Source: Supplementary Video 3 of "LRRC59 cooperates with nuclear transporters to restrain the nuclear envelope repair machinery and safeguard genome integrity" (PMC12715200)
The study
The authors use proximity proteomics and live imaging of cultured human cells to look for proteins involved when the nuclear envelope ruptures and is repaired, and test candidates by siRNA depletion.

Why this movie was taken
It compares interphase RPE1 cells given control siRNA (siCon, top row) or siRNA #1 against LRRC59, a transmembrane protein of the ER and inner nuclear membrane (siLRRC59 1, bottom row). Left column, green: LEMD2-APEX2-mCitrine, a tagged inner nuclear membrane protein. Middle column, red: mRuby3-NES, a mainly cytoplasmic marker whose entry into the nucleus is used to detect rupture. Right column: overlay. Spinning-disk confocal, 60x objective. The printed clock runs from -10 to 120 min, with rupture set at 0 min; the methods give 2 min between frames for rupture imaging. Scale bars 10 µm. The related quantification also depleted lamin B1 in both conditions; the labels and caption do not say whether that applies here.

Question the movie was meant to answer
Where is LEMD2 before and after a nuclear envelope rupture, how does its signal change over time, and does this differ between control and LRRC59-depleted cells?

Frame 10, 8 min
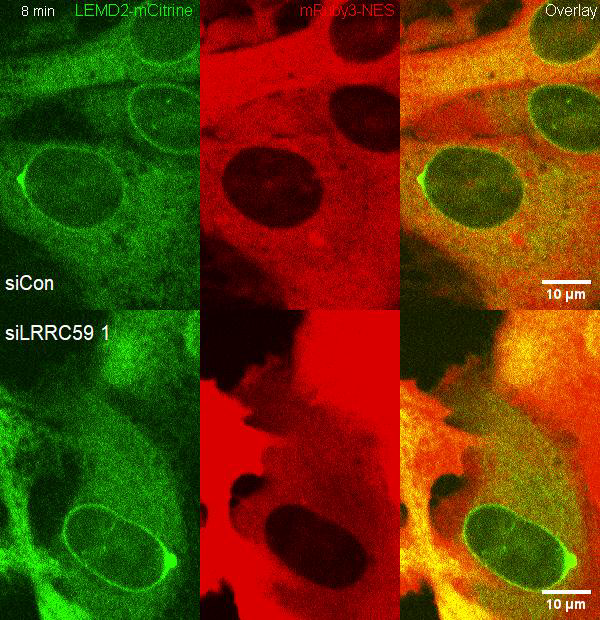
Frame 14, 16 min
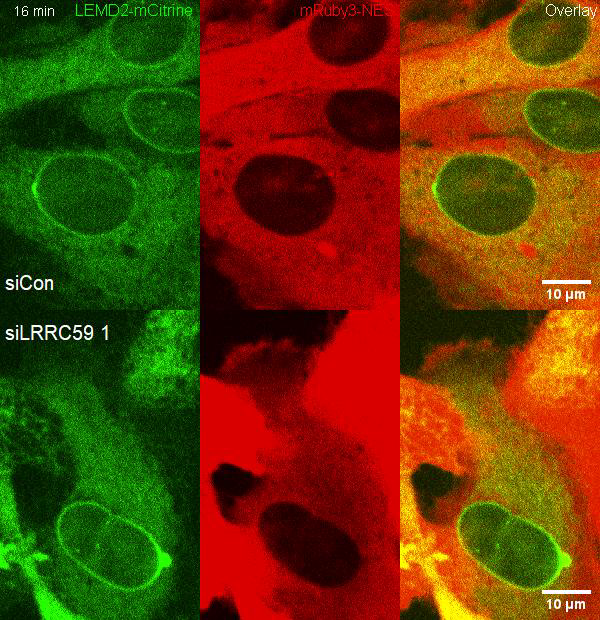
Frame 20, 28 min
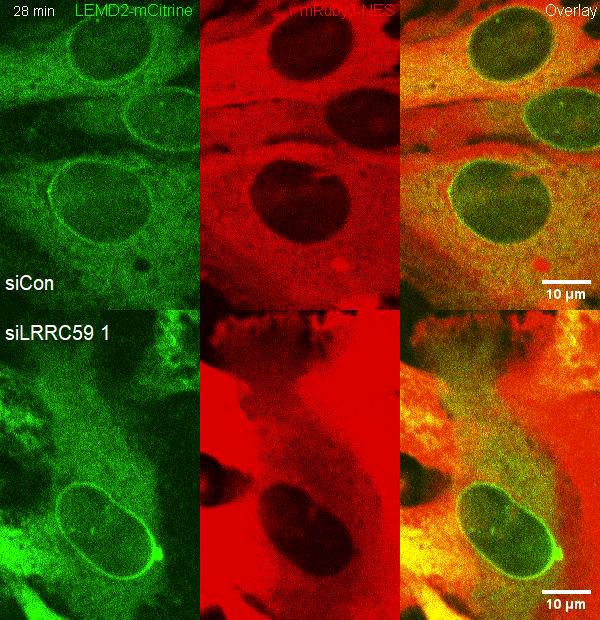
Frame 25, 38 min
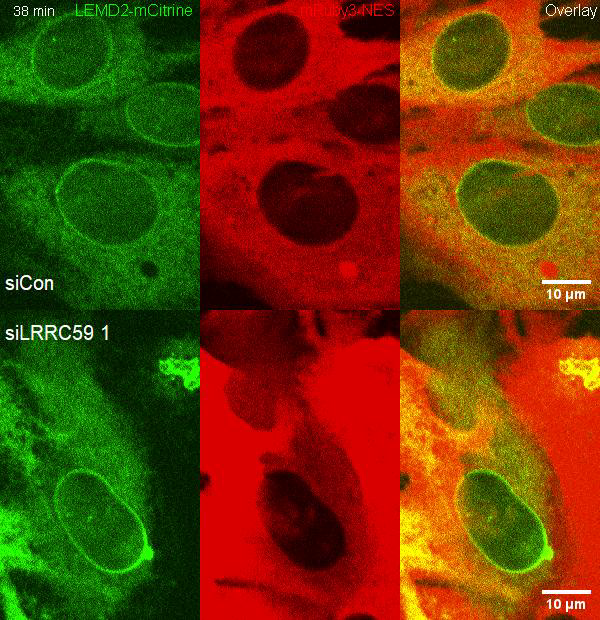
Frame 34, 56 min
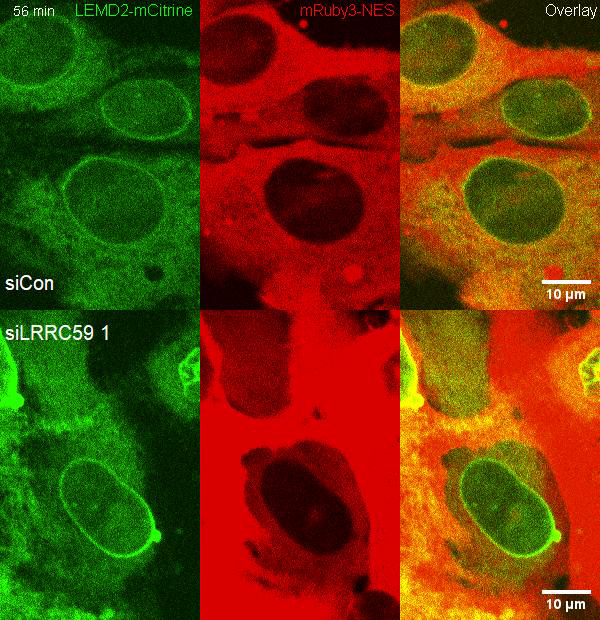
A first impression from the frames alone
Barrier recovery and LEMD2 removal separate by about two hours after LRRC59 depletion. Seen: both nuclei expel most mRuby3-NES within about 2 min and stay dark. The control LEMD2 focus is mostly gone by 28 min, while the depleted nucleus keeps a larger focus to 120 min. Established: LEMD2 engages CHMP7 and ESCRT-III, which VPS4 disassembles. Inference: functional sealing and LEMD2 release are separate steps, and LRRC59 could limit LEMD2 loading or speed its release. With one cell per condition, a different wound geometry or LEMD2 dose remains possible, and nuclear export can mask a small leak.

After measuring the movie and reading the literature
Repair protein lingers after nuclear barrier recovers
In one control and one LRRC59-depleted cell, most of the marker that leaked into the torn nucleus was gone within two minutes, but a patch of the repair protein LEMD2 stayed at the wound for two hours in the depleted cell and under an hour in the control, as the source paper already reports and plots.

What this movie cannot test comes first: it images a shuttling marker, not membrane sealing, in one control and one depleted nucleus with unmatched LEMD2 levels, and it holds no rescue or wound-size measure.

When the nuclear envelope tears, cytoplasm enters the nucleus and the inner-membrane protein LEMD2 gathers at the hole, where it engages CHMP7 and ESCRT-III. The first reader saw the barrier marker recover quickly in both cells while LEMD2 stayed far longer after LRRC59 depletion, and inferred two separate steps.

The observation holds. Nuclear mRuby3-NES rises by the same relative amount in both nuclei, and about 70% of it is gone 2 min later. The control LEMD2 focus halves by about 20 min and is about 10% at 44 min, though a faint spot survives to about 48 min. The depleted focus is larger, halves at about 60-68 min, and from 90 to 120 min sits at a steady 41-59 px. Clipping makes half-times approximate, and the depleted rim began 1.25x brighter. In the untreated half of Video 6 a discrete spot again lasts, to 180 min, in the depleted cell while the control fades to near rim level by 60 min. That makes 2 of 2 depleted cells against 0 of 2 controls.

Matched influx argues against a bigger leak as the cause in this pair. A masked small leak is harder to exclude: red lingers slightly above baseline. But a similar residue remains in the control, and in the depleted cell it fades while the focus stays.

The source paper already holds the result. Fig. 5b plots LEMD2 for 120 min in 35 and 50 cells. Marker re-entry half-time is not significantly changed, and CHMP4B dynamics are near normal. Rescue data tie the LEMD2 effect to LRRC59. Its text concludes that sealing proceeds while resolution of the LEMD2-CHMP7 sensor fails. Some of its own data are less tidy: recovery curves differ by area, and siRNA #1, unlike #2, prolongs CHMP4B somewhat. Other wound proteins, the A-type lamins, were known to outlast functional repair.

Two refinements remain. Control cells also clear the marker long before LEMD2; depletion lengthens that gap. And population curves have CHMP7 nearly gone by 20-30 min while LEMD2 stays for two hours, so the late patch may lack its partner. No cell carried both labels, so that is untested. The finding is real, reasonably interpreted, and not new.

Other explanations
1. Larger wound or influx as sole cause (about 5%). Against: influx and early re-exclusion match. Wound diameter was not measured.
2. Higher LEMD2 dose as a main contributor in this pair (about 15%). For: rim 1.25x brighter before rupture. Against: the paper's curves are normalised to the pre-rupture ROI and still differ. A matched-dose test is not available.
3. Small persistent leak masked by export (about 12%). For: depleted red stays about 11% above baseline for about 30 min; marker recovery does not prove sealing, as siCHMP2A shows. Against: a similar residue in the control, whose focus goes; depleted red returns to baseline while the focus persists; CHMP4B leaves by 8 min in the one depleted cell of Video 5. An inert marker is needed.
4. Repeated rupture at the same site (about 5%). For: depleted cells re-rupture more often. Against: no second influx in the sampled frames; events shorter than 2 min would be missed.
5. Display clipping (under 5%). It distorts peak and half-time, not presence at 120 min against absence in the control.

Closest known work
Nearest: PMC12715200 (source, opened): same movie, same conclusion, with population data and rescue. Left as new: only the red and green traces of these two cells on one clock.
PMC8909658 (passages opened): A-type lamins peak at about 10 min at laser ruptures; their stabilization takes 'considerably longer than is required for the functional repair', with a speculated 'scar'. Same idea, different protein, no LRRC59.
PMC9617480 (passages opened): lamins A and C at rupture sites 60-70 min after laser damage. Different protein.
PMC11445188 (passages opened): early LEMD2 and CHMP7 recruitment after laser rupture; no LRRC59.
PMC8324300, PMC10668030, PMC6359192: search openings only, not opened.

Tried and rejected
A polar rim tracker lost the contour after about frame 14; only its early influx ratios are kept. Threshold masks replaced it but merge with a neighbour (control, from frame 56) or are cut by a bright process (depleted, after about frame 56), so late depleted values come from hand-placed positions. Automated tracking in Videos 4 and 6 left the depleted focus; Video 6 was redone by hand, where the rim reference failed in several frames, so raw peaks are quoted; Video 4 stays by eye. Literature searches found no earlier report of LEMD2 outlasting repair after LRRC59 loss.

